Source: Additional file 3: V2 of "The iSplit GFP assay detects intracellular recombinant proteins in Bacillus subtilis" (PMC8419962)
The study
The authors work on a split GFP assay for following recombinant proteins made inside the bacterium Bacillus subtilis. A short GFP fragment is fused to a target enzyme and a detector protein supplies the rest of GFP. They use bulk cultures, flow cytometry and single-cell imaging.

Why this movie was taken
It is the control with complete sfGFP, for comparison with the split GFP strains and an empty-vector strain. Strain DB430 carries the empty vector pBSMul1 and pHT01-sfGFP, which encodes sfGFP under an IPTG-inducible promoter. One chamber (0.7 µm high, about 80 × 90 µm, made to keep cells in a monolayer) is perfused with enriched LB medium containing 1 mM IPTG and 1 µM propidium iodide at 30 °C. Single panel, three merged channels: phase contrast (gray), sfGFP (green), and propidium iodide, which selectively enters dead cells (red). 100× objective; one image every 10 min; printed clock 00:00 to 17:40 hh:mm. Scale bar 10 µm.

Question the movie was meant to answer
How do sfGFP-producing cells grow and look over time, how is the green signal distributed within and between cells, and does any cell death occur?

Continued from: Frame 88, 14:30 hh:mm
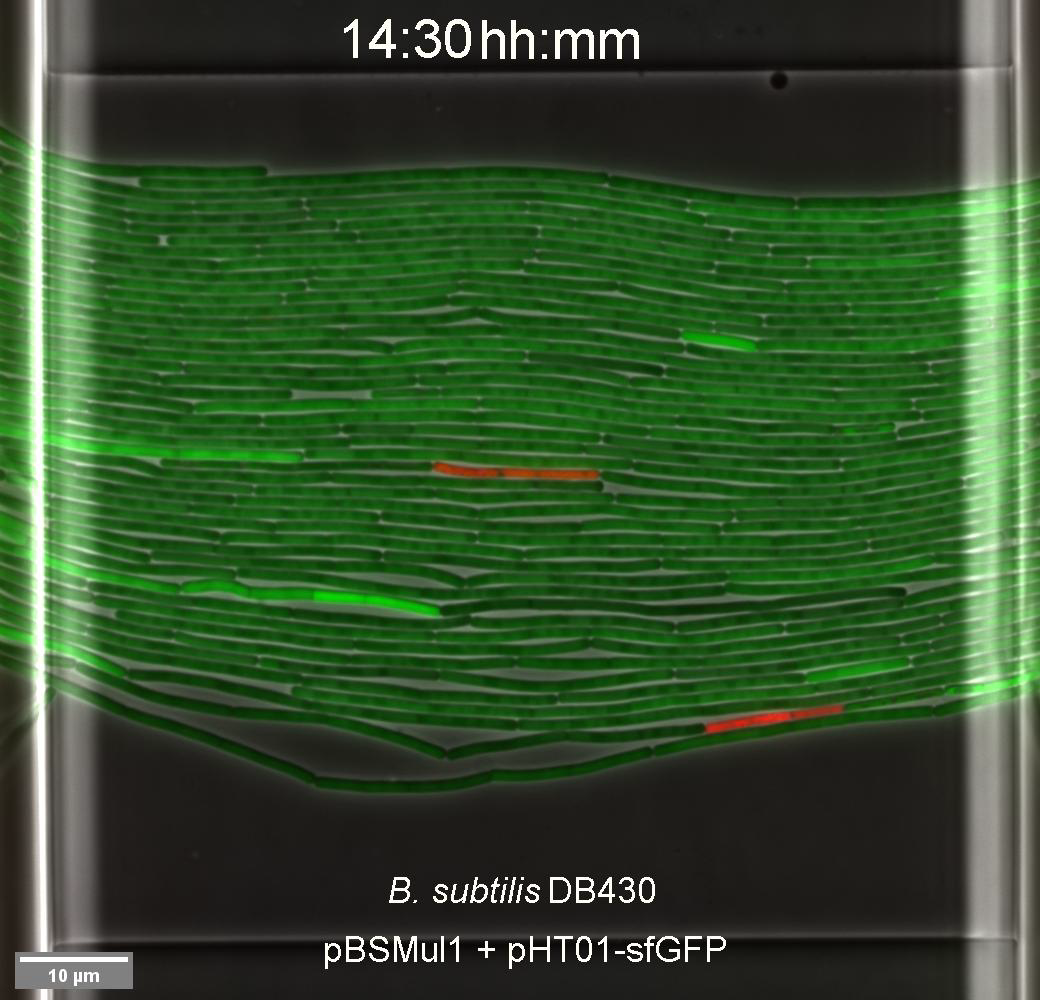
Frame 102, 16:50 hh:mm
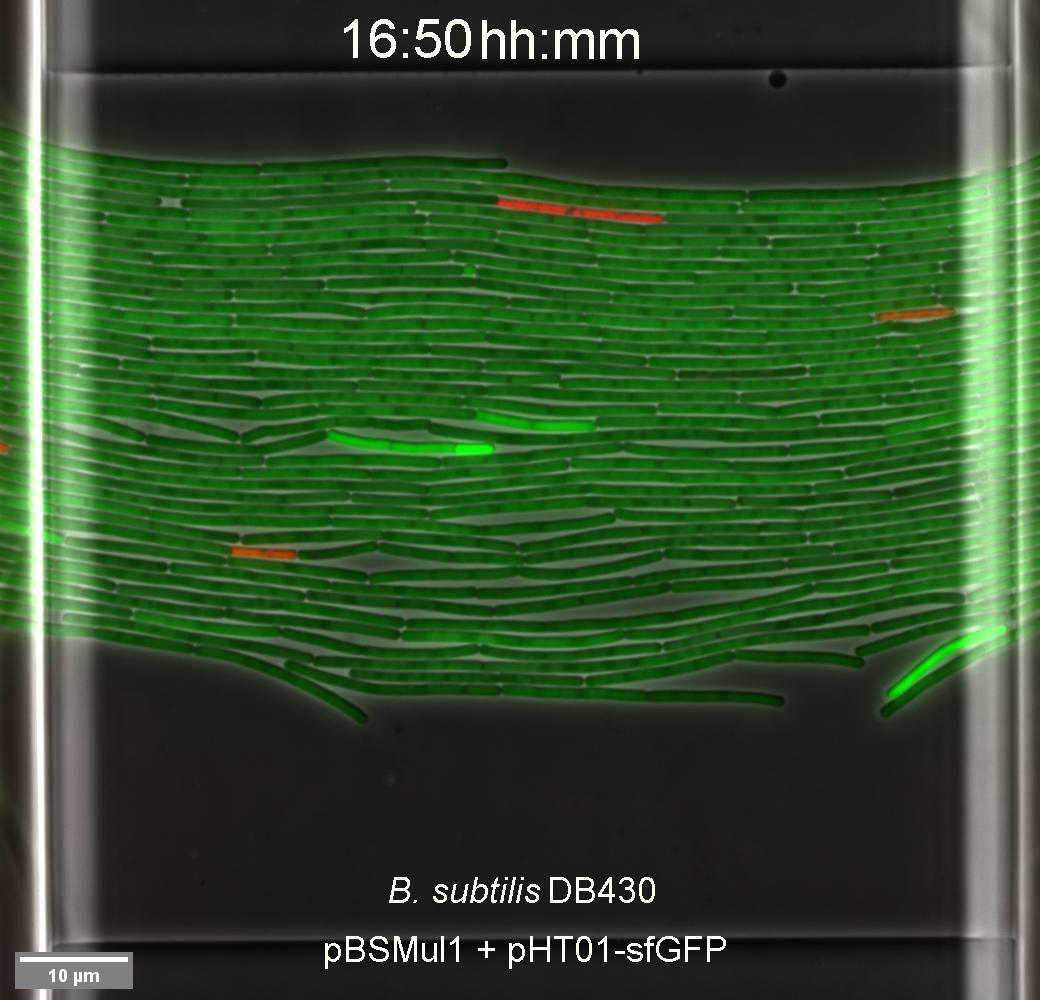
Between 14:40 and 14:50 a block of cells leaves at once: the lowest chains, including the stained lower pair, are gone, the remaining sheet slides up to about 14 µm sideways, and covered area falls from about 71% to 62%. Growth pressure or flow at the outlets probably expelled them together, so stained cells can vanish by export as well as lysis. The survivors then keep elongating, with a sheet-wide doubling time near 70–85 min.

Deaths continue as scattered events. At the upper edge, one rod stains by 15:20; its neighbour has lost most sfGFP by 15:40 and stains by 16:00, another staggered failure across a septum. Other dying rods show both sfGFP and propidium iodide, and one keeps this mixed signal from 15:00 to 16:50. Membrane failure therefore need not release sfGFP quickly; small lesions or trapped protein could hold it back. The older mid-sheet pair stays near 16 µm long and is pushed out unlysed.

High-sfGFP cells still differ in growth. One stretch lengthens from about 8 to 15 µm between 15:40 and 16:50, ending with a short, much brighter segment whose sharp boundary suggests a septum. At the lower edge, two linked rods hinge into a V, then fold side by side. One brightens while elongating slowly, from about 8 to 12 µm in two hours; its partner stays dimmer. Nearby, a kinked junction parts into free ends, consistent with autolysins cutting the shared wall, perhaps helped by bending strain.

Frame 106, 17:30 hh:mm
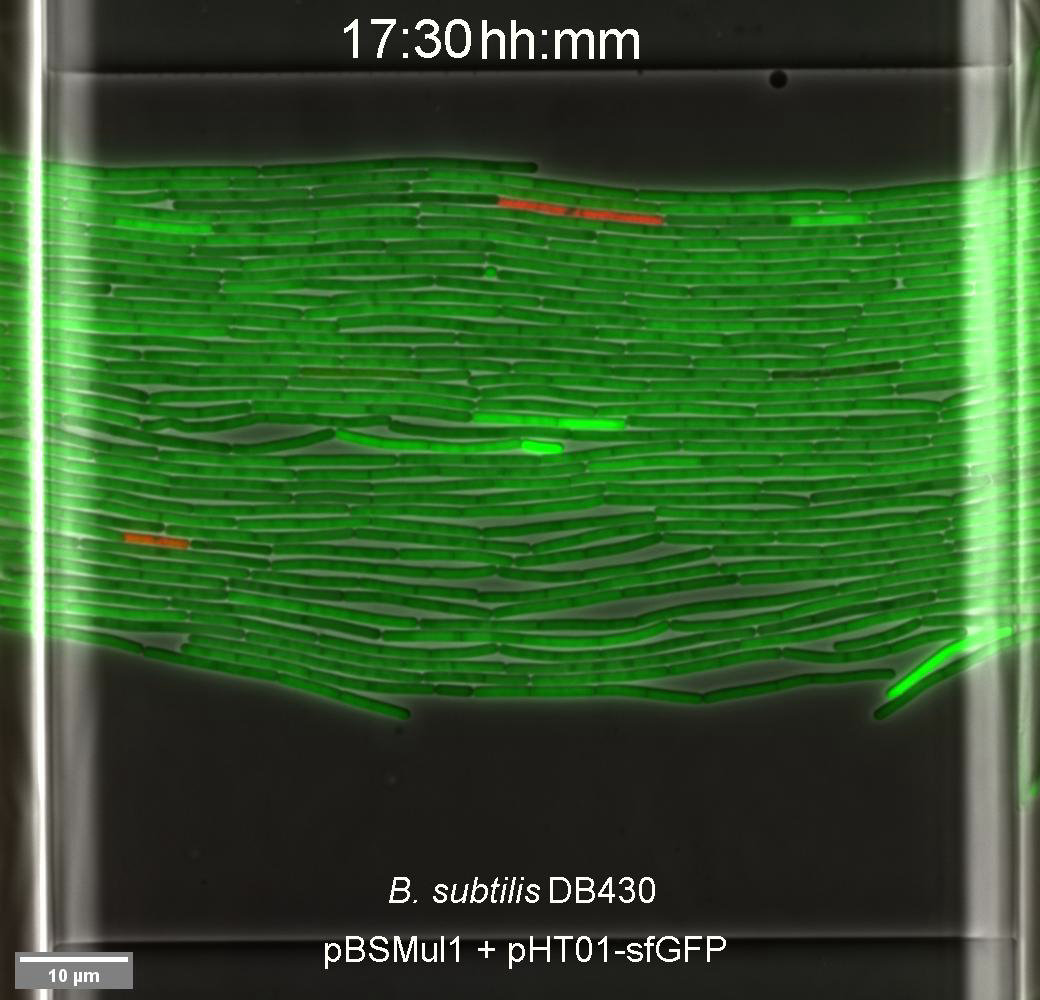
The living sheet brightens as a whole. Typical sfGFP rises by about 30% in these 40 min, while two stained rods, which cannot make new protein, gain only the amount that the surrounding glow adds. The rise therefore belongs to the living cells rather than to a change in illumination. Elongation has slowed, to a sheet-wide doubling time near 85–90 min, so dilution is weaker, but the rise looks too fast for that alone and synthesis per cell volume has probably increased; why is unclear.

One chain shows dilution at work within this trend. Its short, very bright terminal segment stays near 3.6 µm while the dimmer stretch beside it lengthens from about 12 to 17 µm: the arrested cell keeps its sfGFP, while its neighbour spreads sfGFP through new volume. Near the upper edge, a segment brightens faster than the sheet while lengthening from about 5 to 7 µm, beside a dimmer chain-mate, perhaps through unequal plasmid inheritance.

Growing cells keep venting through the sides. The two rods with mixed sfGFP and propidium iodide signal retain it; one is carried out intact. A non-growing 12 µm rod with little sfGFP gains only a faint dye tint, and another mid-sheet stretch tints faintly from about 17:20. These are probably failing membranes, though the signals are weak.

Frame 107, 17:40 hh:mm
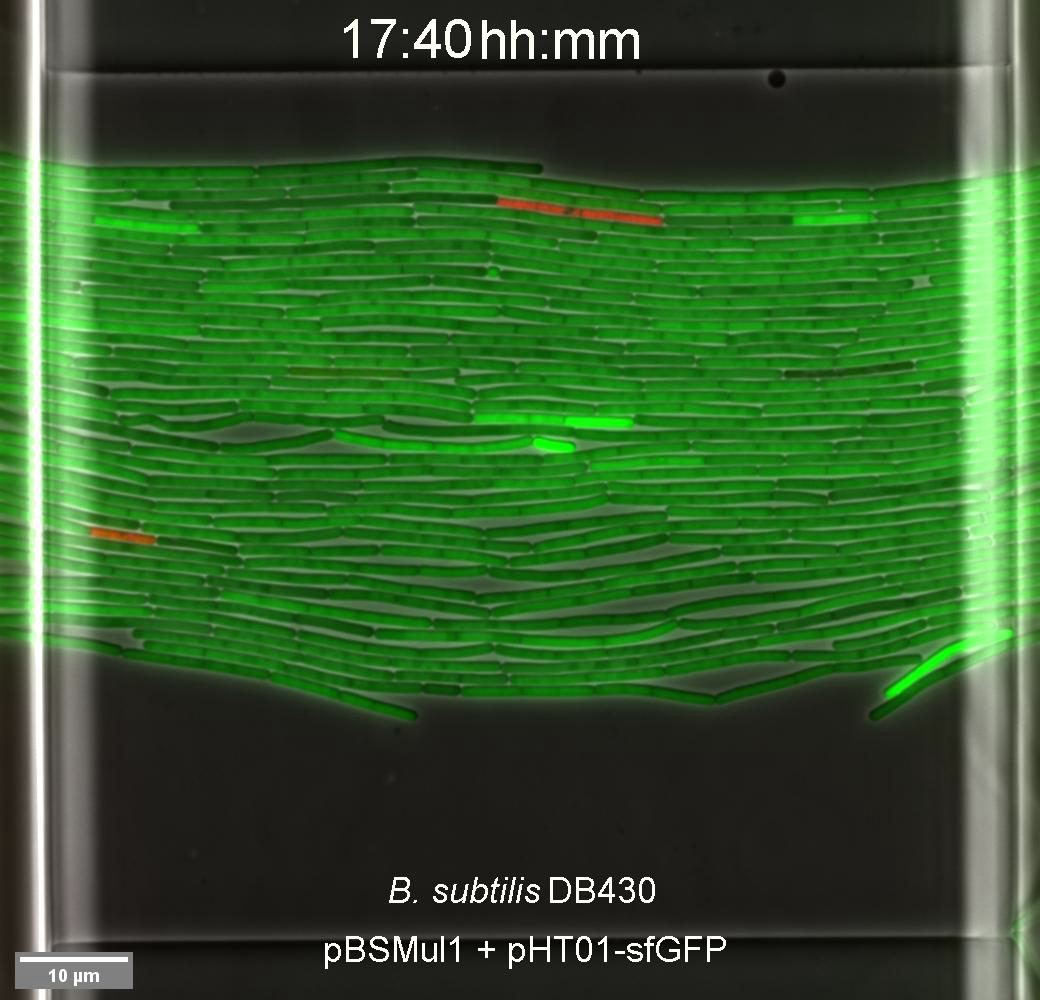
In this last interval the living cells keep elongating and the dead ones do not, so growth itself carries the dead toward the outlets. One upper-edge stretch lengthens from about 19.5 to 21 µm, or roughly 8% in 10 min, and the sheet as a whole stretches by about 6%. That implies a doubling time of about 90–115 min, slower than the early 50 min, though one short interval makes the exact value uncertain; crowding or limited nutrient access could contribute. The living cells also brighten by a further 7% or so, as expected if sfGFP is still being made faster than growth dilutes it. The lower stained rod does not grow while its row pushes it outward by a few micrometres. The upper stained pair stays near 16 µm and barely moves. The 12 µm rod with little sfGFP also does not grow clearly, and no new cell stains.

The very bright terminal segment remains near 3.7 µm beside a stretch that lengthens by about 8%, again fitting lost dilution. Most cells end the movie growing, with fairly even sfGFP; very bright and dead cells remain scattered minorities. Deaths alongside full-length sfGFP cannot be attributed to its expression without the empty-vector comparison.

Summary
IPTG drives sfGFP synthesis in the cytoplasm, growth dilutes the protein, and an intact membrane keeps it in and propidium iodide out. The founders already contain sfGFP at 00:00. Two slightly dimmer, non-growing sister rods take up dye at 00:50 and 01:00, while their neighbours grow with an estimated early doubling time near 50 min. Daughters stay linked, so chains buckle and fold into bundles (06:00), then pack into an aligned sheet by 09:50. Elongation along one axis vents cells through the sides, leaving free space above and below the sheet to the end. Twice, at 12:00 and 14:50, a block of chains leaves within one 10-min interval and the sheet loosens.

From about 04:00, scattered cells become much brighter, some nearly arrested and others still growing; the first lyses between 09:30 and 09:40. Deaths return at 07:20 and continue asynchronously: some stretches lyse to faint remnants, while other cells stay intact but leaky, several with sfGFP and dye together. Late growth is slower, with a doubling time near 70–85 min around 16:00 and 90 min or more by 17:40, while the living cells brighten together by about 60% from 16:20. Most cells are still growing at the end, and growth carries dead cells outward.

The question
The movie answers the descriptive question clearly. Most sfGFP-producing cells keep growing as linked chains (06:00, 09:50, 17:40). sfGFP fills most cells diffusely, without obvious polar aggregates, but differs between cells: a moderate majority contains a few very bright cells, with sharp boundaries between linked neighbours (16:50, 17:40). Cell death does occur, early at 00:50–01:00 and repeatedly from 07:20, always in a small minority (09:50, 16:50).

It answers only partly how often cells die or how expression varies, because cells leave the view, twice in large groups. It cannot show by itself whether sfGFP causes death. The study's empty-vector movie also contains dye-stained cells, by 02:20, so sfGFP is not required for death; comparing rates would need counts from more chambers.

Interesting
1. Very bright cells either nearly stop or keep growing. In the first bright rod, lost dilution can account for most of the early rise; brightening during growth suggests faster synthesis, perhaps from higher plasmid copy number. The late, sheet-wide rise probably combines slower dilution with more synthesis. I am confident of the two states, but not of the cause. Tracking lineages with a plasmid-copy marker and a second, constitutive reporter would test this; chromosomal sfGFP should reduce the variation if plasmid dose matters.

2. Linked neighbours often die in succession, and some keep sfGFP for over an hour after dye entry. Shared inherited damage and small membrane lesions are possible; in other *B. subtilis* cultures, prophage endolysin kills a few cells and weakens their neighbours' walls (PMC5589764). The staggering is clear in several pairs; its cause is a guess. Prophage- or autolysin-deficient strains, a stress reporter and a membrane-potential dye could separate the explanations.

3. Small round sfGFP bodies persist without visibly enlarging. They are probably minicells from misplaced division, though rounded fragments remain possible; my confidence is moderate. Membrane and DNA dyes, with FtsZ or MinD imaging, would show whether they form at polar septa and lack chromosomes.

